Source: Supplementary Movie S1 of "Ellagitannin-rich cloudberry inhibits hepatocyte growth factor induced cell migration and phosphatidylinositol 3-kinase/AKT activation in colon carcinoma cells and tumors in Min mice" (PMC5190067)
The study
The authors use two human colon adenocarcinoma cell lines, HT29 and HCA7, and Min mice to test how an extract of cloudberry, rich in ellagitannins, affects cell motility and signalling through Met, the receptor for hepatocyte growth factor (HGF).

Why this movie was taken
It is the HGF-only condition, without extract, for HT29 cells (APC-mutant). Cells were seeded sparsely on fibronectin, grown for 48-72 h into colonies and treated with 40 ng/mL HGF. Single-panel phase contrast, 20X objective, no fluorescent marker; bright and dark reflect optical contrast only. Images were taken every 5 min for a stated 16 h; the file has 180 frames, about 15 h at that interval. No clock or scale bar is printed.

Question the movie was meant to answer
How do the shape, arrangement and position of the cells and colonies behave over time in the presence of HGF?

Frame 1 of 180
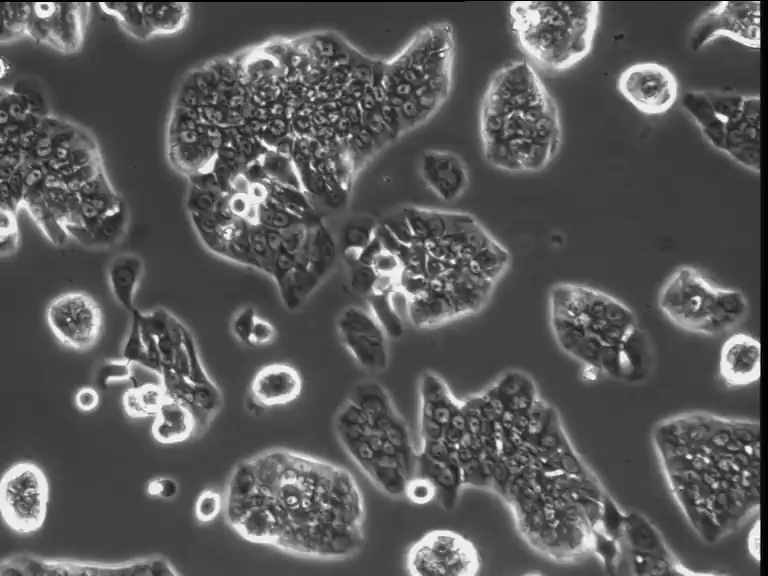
HT29 colon carcinoma cells are living here as separate epithelial islands on fibronectin, the larger ones holding dozens of cells and the smallest only a few. Within an island, cadherin junctions normally tie neighbours together, while integrins at the base grip the fibronectin and let edge cells push out lamellipodia. HGF binds Met, a receptor tyrosine kinase; in other epithelia, its signalling through Ras-ERK, PI3K and Rac drives edge protrusion and spreading, and can loosen junctions until cells scatter. These cells also carry mutant APC, which favours stable β-catenin. The movie asks which response HGF produces here: spreading, migration as a group, or dispersal.

At this point cohesion dominates. Most islands are closely packed sheets with continuous edges, and wide cell-free ground separates many of them. Spreading varies: some islands lie flat enough to show individual nuclei, while small, strongly haloed clusters are probably mounded and weakly spread. Tapered corners on several islands, and a stretched cell joined to a small group by a thin neck, suggest that some edge cells are already polarized or under tension. Isolated bright round cells could be dividing, dying or poorly attached. One frame cannot show movement, nor whether HGF has already acted.

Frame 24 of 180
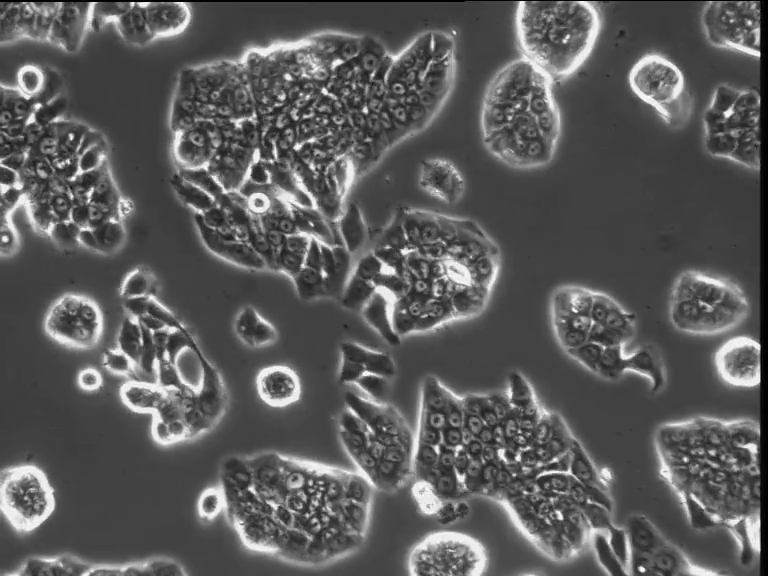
Over about two hours the islands loosen from within while most cells stay attached, so the response so far is partial: cells partly uncouple and reshape, without scattering. Cells in several islands become angular or spindle-shaped, and bright clefts open between them, most clearly in the left-hand island and in a tiny central group that pulls into spiky cells joined at a few points. This fits weakened junctions combined with actomyosin contraction, plausibly driven by Met, though this movie has no untreated comparison.

Traction shows in the small stretched group, where a hole steadily widens behind a taut edge cell. Its outlying cell loses the thin neck early, then rejoins, so separation is reversible. On the right, one island sends out a cell on a tapering stalk that remains tethered. The two large central islands narrow the gap between them as edge cells meet. Compact, haloed clusters mostly stay mounded, although one has begun to extend a thin lamella, so responses differ between colonies.

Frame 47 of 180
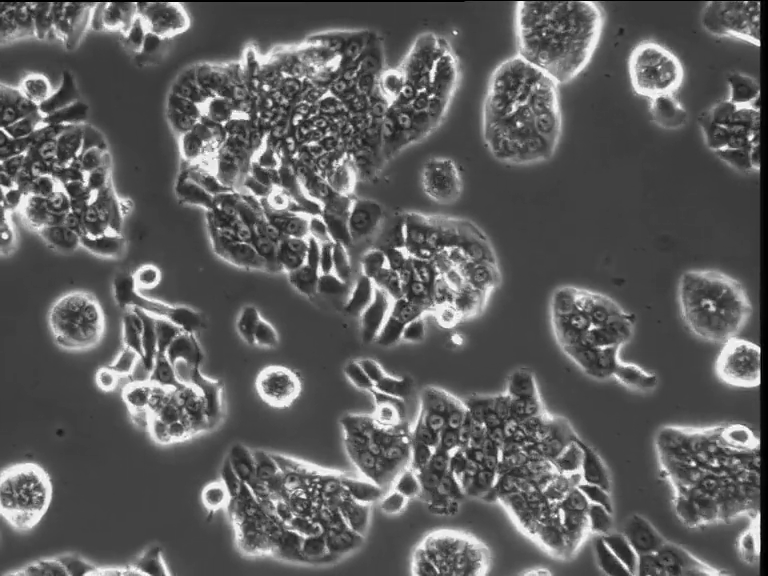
The islands keep uncoupling at their edges but still do not scatter. At the facing borders of the two central islands, edge cells turn into a row of nearly parallel spindles separated by widening clefts, yet joined at their ends, as if local contraction outpaces junctions that have weakened but not failed. The cell on the right-hand island's stalk is still tethered after four hours.

Tension also relaxes: in the small stretched group, the hole stops widening and shrinks late in the interval as its taut edge cell gives way and the group compacts.

Proliferation probably continues alongside. Between the lower islands, a rounded doublet flattens into two spread cells that bridge neighbouring islands, most simply daughters re-adhering after division. Several other cells round up within islands; mitosis is likely for some, but detachment or death is possible.

Compact clusters still mostly resist. The extension I called a lamella now contains a distinct cell body on a narrow neck, so it is probably an edge cell moving out.

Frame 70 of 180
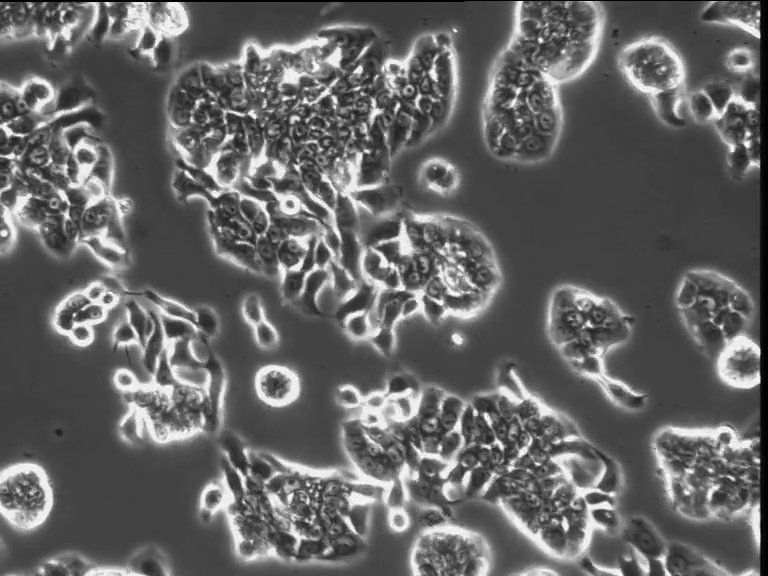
The islands now rearrange as well as loosen: cells divide, exchange partners and join other groups, so uncoupling still has not become scattering. A rounded cell at the tip of the small stretched group touches the left-hand island, then lets go and splits into two within about ten minutes. Both daughters settle on the neighbouring compact cluster, leaving a thin tether to the old group, and that cluster then resolves into distinct rounded cells. Two other cells, one above the lower islands and one in the notch of the large upper island, stay round for about an hour, bleb briefly and become pairs. Mitosis is thus one ordinary way for a cell to round up and loosen its neighbours, with no need for Met.

At upper right, two touching islands lose the bright seam between them and merge across a broad neck, and the tiny spiky group draws up against the lower large island. New contacts can therefore consolidate while others are pulled open, most clearly at the right edge of that island, where arched cells now frame a wide gap. This suggests junction turnover under traction rather than complete loss of adhesion.

The stalked cell on the right stretches farther but remains tethered after nearly six hours. The compact cluster at far right now shows distinct cells, so resistance to loosening may be delayed rather than permanent.

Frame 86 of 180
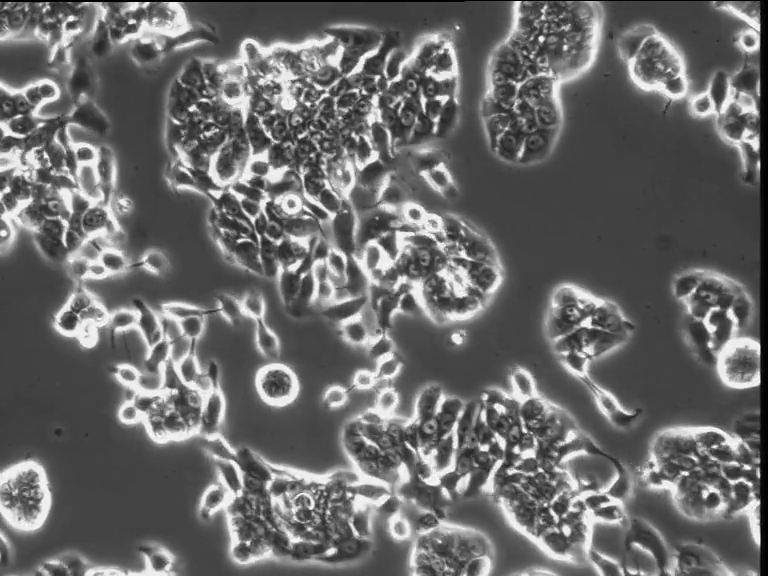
Uncoupling now verges on local dispersal: cells at the margins leave their neighbours but stay linked by thin strands, and many soon make new contacts. The former tiny spiky group, which had drawn up against the lower large island and rounded, is now strung out as a beaded chain that nearly spans the gap to the central island. Weakened junctions that stretch into tethers before failing would explain this, perhaps helped by Met-driven motility.

In the small stretched group, the cells bordering the hole separate early, opening the ring. Its tether toward the left later breaks, while its upper cell extends and reaches the dumbbell-shaped pair. Loss of old anchorage and protrusion toward new partners thus happen together.

The compact cluster between the upper and central islands spreads a thin lamella and begins to part into spindles, and clefts open within two right-hand colonies, supporting a delayed response. Yet the merged upper-right island stays cohesive, one round cluster remains unspread, and the stalked cell is still attached after about seven hours.

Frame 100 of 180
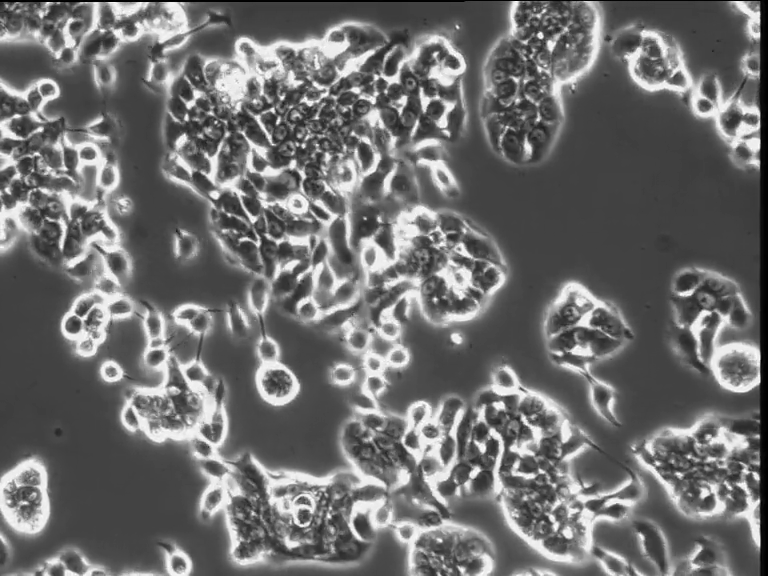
Local dispersal now yields at least one free cell: the cell tethered below the left-hand island moves out, its strand fails about midway through the interval, and it stays alone in open ground. This is scattering in miniature, with traction outlasting a weakened junction. It remains the exception after just over eight hours. The beaded chain does not break up; its rounded cells regroup and, with cells apparently loosening from the central island's margin, now span the gap.

Reattachment still competes with release. The dumbbell pair contacts the large upper island at one end and the round cluster at the other, while its connecting strand persists. The right-hand stalked cell loses its broad leading foot and its reach shortens, but it stays tethered, so protrusion is reversible.

A cell in the upper island stays round for about half an hour, then becomes a bright granular mass; the rounded pair on the central island changes similarly. Rounded cells elsewhere blebbed in this way just as they split in two, so blebbing around division is the likelier reading, although daughters are not resolved here and blebbing death remains possible. The merged upper-right island remains cohesive.

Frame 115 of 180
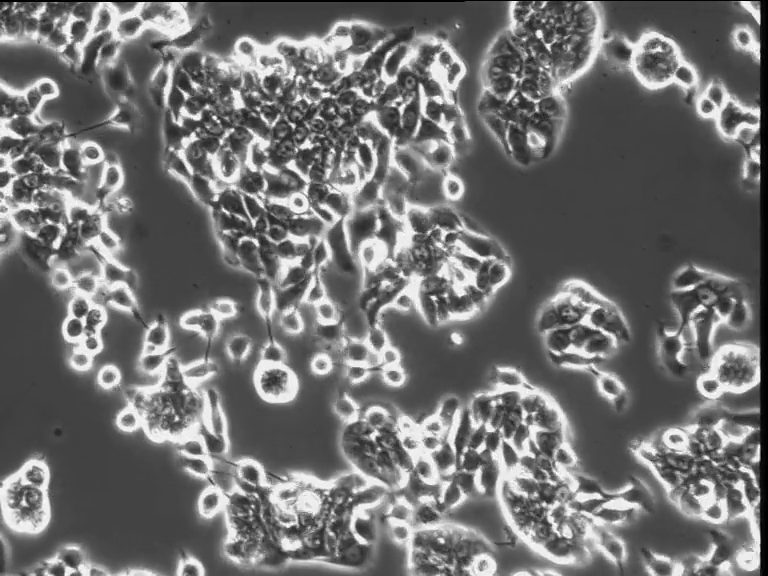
Release and recapture now run side by side, so a free cell is not necessarily lost to the colony. The lone cell crosses open ground over about an hour, mostly rounded, and touches the arched cell of the small stretched group. Another cell, first stretched beside that group, retracts, rounds and moves alone toward the dumbbell pair. Weak adhesion and active motility probably coexist.

Elsewhere, tension discharges: the long, taut cell beside the lower large island lets go early and its gap collapses into short spindles. The right-hand stalked cell shortens but stays tethered, while its parent island becomes rounder. The upper-right cluster re-compacts into a ball after a cell in it rounds and blebs, so shape changes of whole groups can also reverse, and division may contribute. The beaded chain thins at its lower end, whereas clefts now open in the lower lobe of the long-cohesive merged island.

The upper island's granular mass clears within about an hour of appearing, leaving intact-looking cells, and another above the lower islands comes and goes within about 25 minutes and also leaves whole cells. This fits transient blebbing around division better than death.

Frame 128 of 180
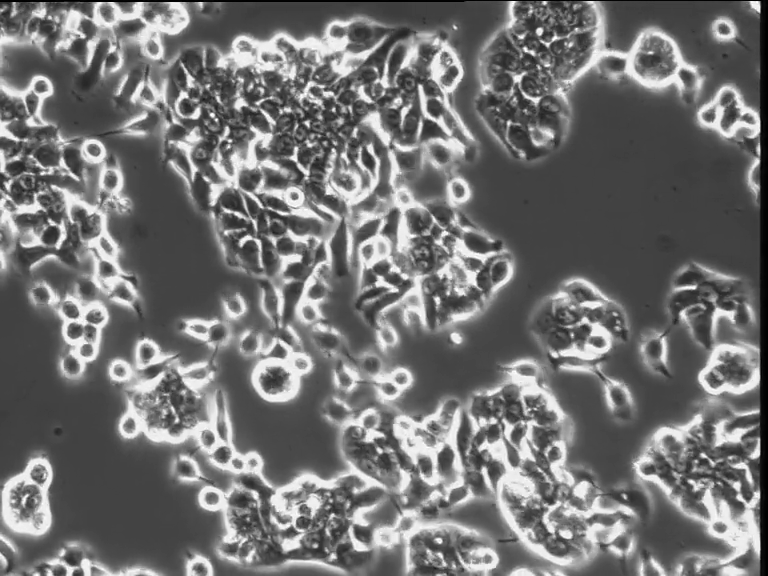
Contact between motile cells is now often too weak to become a junction, so meetings do not always mean recapture. The lone cell slides off the arched cell and pairs with the second free rounded cell, but the two part again within about half an hour. A different free cell, from the lower end of the beaded chain, drifts to the right side of the compact round cluster and stays against it. Cadherin engagement may differ between these encounters, or opposing traction may simply win in one.

Linkage also strengthens: below the upper island, a second spindle cell converges beside the tethered one, turning a single strand into a two-cell bridge to that cluster. The right-hand stalked cell reaches out again, still tethered after about 10.5 hours, and a neighbouring group's edge cell draws away on a thread.

Division also reshapes groups. The round cluster at far right, which had pushed out one rounded cell, sees it split in two, and the daughters spread back against the cluster as a lobe; a rounded cell beside the lower-left island likewise splits. Not every change of outline is therefore a loosening response. The merged upper-right island keeps its continuous margin despite sharper internal boundaries, so the response remains uneven.

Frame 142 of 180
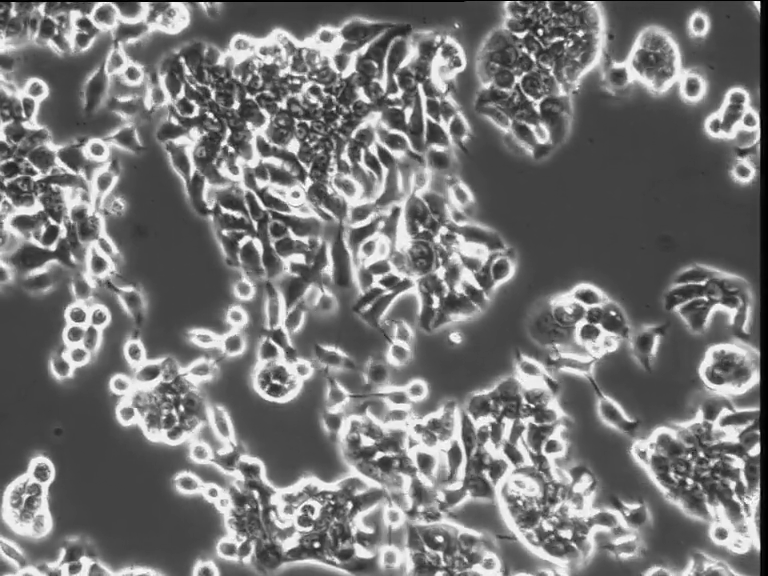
Colony compactness is changing in both directions: the round cluster below the upper island, long among the most resistant, develops internal clefts late in the interval, while the far-right cluster takes its two newly divided cells back into a smooth ball. Shifting balances of cortical tension, cell-cell adhesion and substrate grip probably explain this better than one-way junction loss.

Release and recapture continue. The two rounded cells that had parted both come together again beside the arched cell and line up as a chain reaching the upper island's lower corner, so a failed meeting does not prevent a later one. The cell that settled on the right side of the round cluster stays there. The threaded edge cell on the right loses its visible tether and moves to the stalked cell's parent island, swapping neighbours; within that island a rounded cell blebs and splits in two.

Between the central and lower islands, a rounded cell draws out a long, straight strand, suggesting sustained tension on a surviving attachment. The right-hand stalked cell extends a tapered foot but is still tethered near 12 hours, so full scattering remains uncommon.

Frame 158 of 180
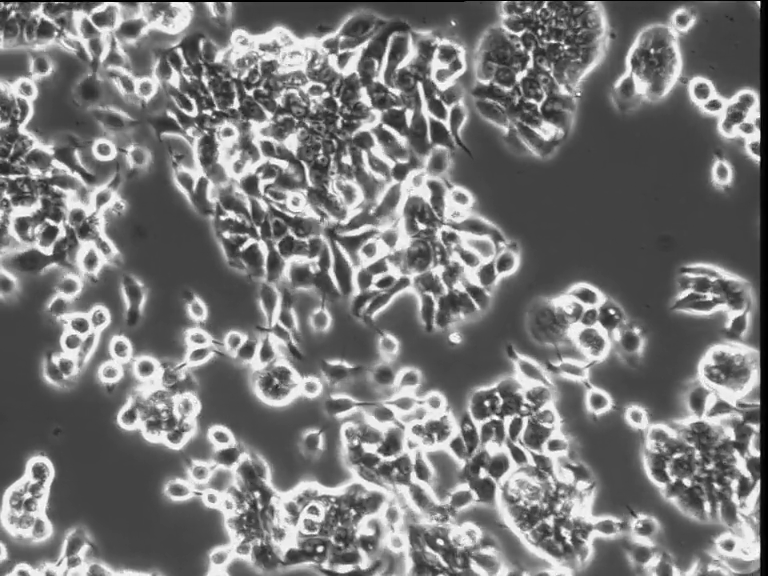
More cells now reach release: weakened adhesions let go at one end while the cell holds or finds another contact, so colonies shed singles and small chains without dissolving. The spindle cell below the left-hand island loses its lower contact early, then its upper tail, and is left isolated. Failed junctions followed by tail retraction would explain that order.

The rounded chain does the reverse. Its top cell lets go of the upper island's corner, and the chain draws down and joins cells on the round cluster, leaving that top cell behind. At upper right, a rounded cell likewise leaves the compact ball for the group beside it.

On the right, a brief contact seems to pull a cell out. The stalked cell's foot touches an edge cell at the corner of the lower-right colony; as the stalked cell then shortens and rounds, that edge cell comes out of its colony, joined to the foot by a strand until about 13 hours. Traction through a new contact would explain this, though the edge cell may also have crawled.

Contraction persists too: the arched colony closes its gap into parallel spindles, and the round cluster loses its clefts. Cells along the upper island's top margin brighten, probably by rounding up or piling up.

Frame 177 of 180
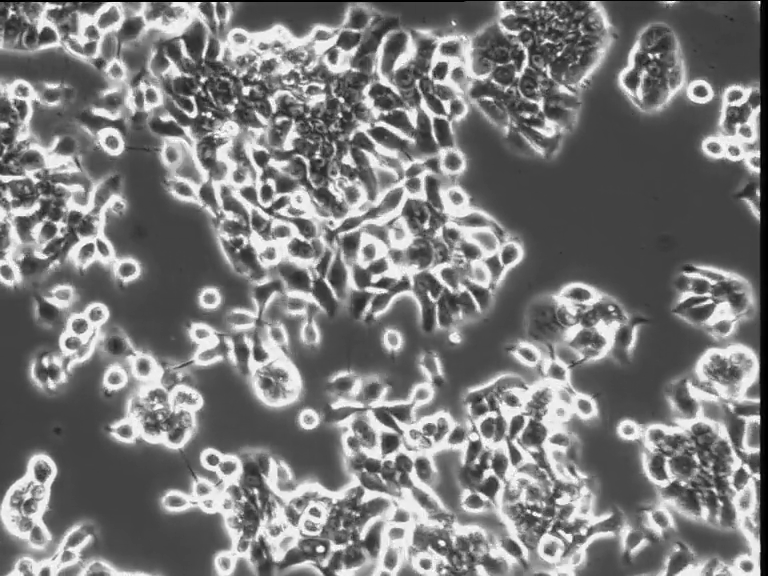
Release remains easy, but single cells seldom stay lost: after nearly 15 hours under HGF the colonies are loose and exchanging cells, not fully scattered. The spindle cell isolated below the left-hand island shortens, rounds and returns to that island's lower edge. Another tailed cell beneath the round cluster moves across to the lower colony, and the lone cell at far right slowly rejoins its group. Weak adhesion combined with poorly directed motility probably explains this: one free rounded cell drifts toward the left-hand island, then turns back.

New losses come late. The cell attached to the round cluster lets go and moves off, and the rounded cell hanging below the central island loses its visible tether. The long-stalked cell now lies against the lower island, its companion beside the lower-right colony.

Islands still advance as groups, too: the upper island's edge nearly closes its gap with the cohesive upper-right island. Its bright upper margin flattens somewhat, so the rounding or piling was partly reversible.

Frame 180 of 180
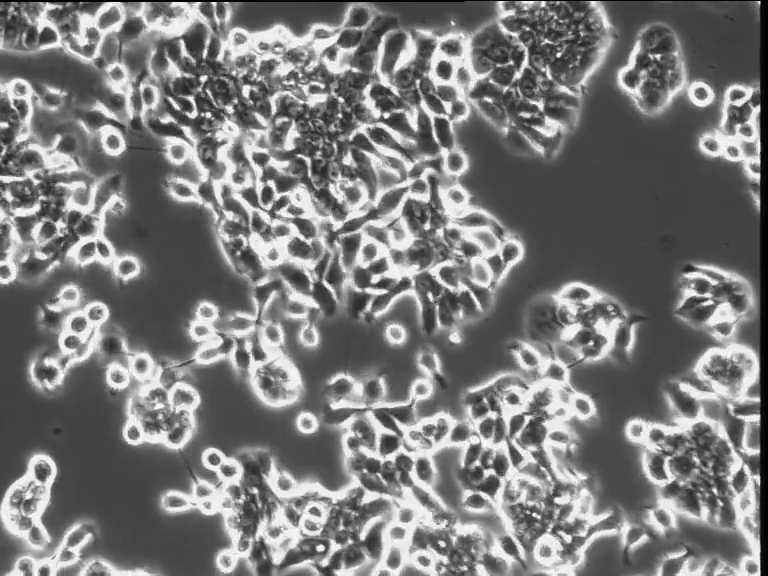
Recapture dominates the last 15 minutes: single cells that left the colonies are drawn back into contact within minutes. A free rounded cell in the ground right of the left-hand island, probably the one that earlier turned back, moves steadily down and within about ten minutes meets the small group beside the round cluster. The stalked cell's former companion likewise closes its gap with the lower-right colony. Whether either contact becomes a cadherin junction is not yet visible.

Contractility can also shift quickly. A flat cell on the upper island's left margin rounds up while the fine strand to its neighbour persists, and a tailed cell on the lower-left cluster pulls in its protrusions and rounds against it; lost substrate grip or raised cortical tension could explain both.

The movie therefore ends with loosened, cell-exchanging colonies and limited scattering. Without an untreated comparison, it cannot show how much of this HGF causes.

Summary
HT29 cells hold their colonies together through a balance of cell-cell adhesion, grip on fibronectin and actomyosin contraction; in other work, an antibody against E-cadherin alone loosens HT29 colonies [PMC2033731]. HGF acting through Met probably shifts that balance toward protrusion and junction turnover, though no molecule is visible here. The movie opens with compact, smooth-edged islands. By about 2 h, clefts open and cells become angular or spindle-shaped, while most stay attached. By about 6 h, cells change neighbours, and two upper-right islands merge as others loosen. From about 7 h, margins shed tethered cells and chains, and by about 8 h one cell has broken its strand and stays free for over an hour. Release and recapture then run together: some cells cross open ground and rejoin colonies, while other contacts fail within half an hour. Division continues throughout: several cells round up, bleb briefly and become pairs. By about 15 h, the upper and central islands form one loose network, small groups and single cells lie around the colonies, and the merged upper-right island still has a cohesive core.

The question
In the presence of HGF, cells change from closely packed to angular, spindle-shaped or rounded; colonies loosen, with ragged margins, and exchange cells. Frames 1, 70 and 115 show this best. Positions change modestly: most colonies stay near their starting places, some spread or merge, and single cells travel between them (frames 100–180). Scattering is therefore real but partial, and differs between colonies. The movie answers the descriptive question clearly, but the causal one only partly. HT29 scattering under HGF is reported elsewhere and needs the junctional kinase PAK6 [PMC4059965], but without untreated cells or Met inhibition this movie cannot separate HGF's effect from normal HT29 behaviour. In the companion movie that is probably HT29 with HGF plus extract, colonies also open seams between cells but shed few of them; one field at higher starting density is not a test. The cells' look and the order of the files support this being S1, without proving it.

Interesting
1. Neighbouring colonies respond very differently: the merged upper-right island keeps its core while the upper island loosens throughout. Met level, junction strength or differentiation may vary, and tight packing may limit HGF's access to Met, as suggested for HT29 colonies [PMC4059965]. The difference is clear, its cause unknown. Test by staining phospho-Met and E-cadherin after imaging the same colonies.

2. Many free cells travel while rounded, with little visible lamella, and often return to a colony. This could be weakly adhesive, contractility-driven motility, with recapture by chance contact or by attraction. I am fairly sure of the rounded movement, unsure of the mechanism. Test with ROCK or Rac inhibitors, different fibronectin densities, and tracks compared with a random-walk model.

3. Compact clusters can open and round up again within one to a few hours, for two different reasons. At far right, a cell bulges out, divides and its daughters are taken back; the round cluster below the upper island opens and closes clefts with no division visible, which fluctuating cortical tension could explain. Rounding and clefts alone therefore overstate scattering. I am fairly sure of the division, unsure of the tension. Test with a nuclear marker, live E-cadherin and myosin reporters, and blebbistatin.

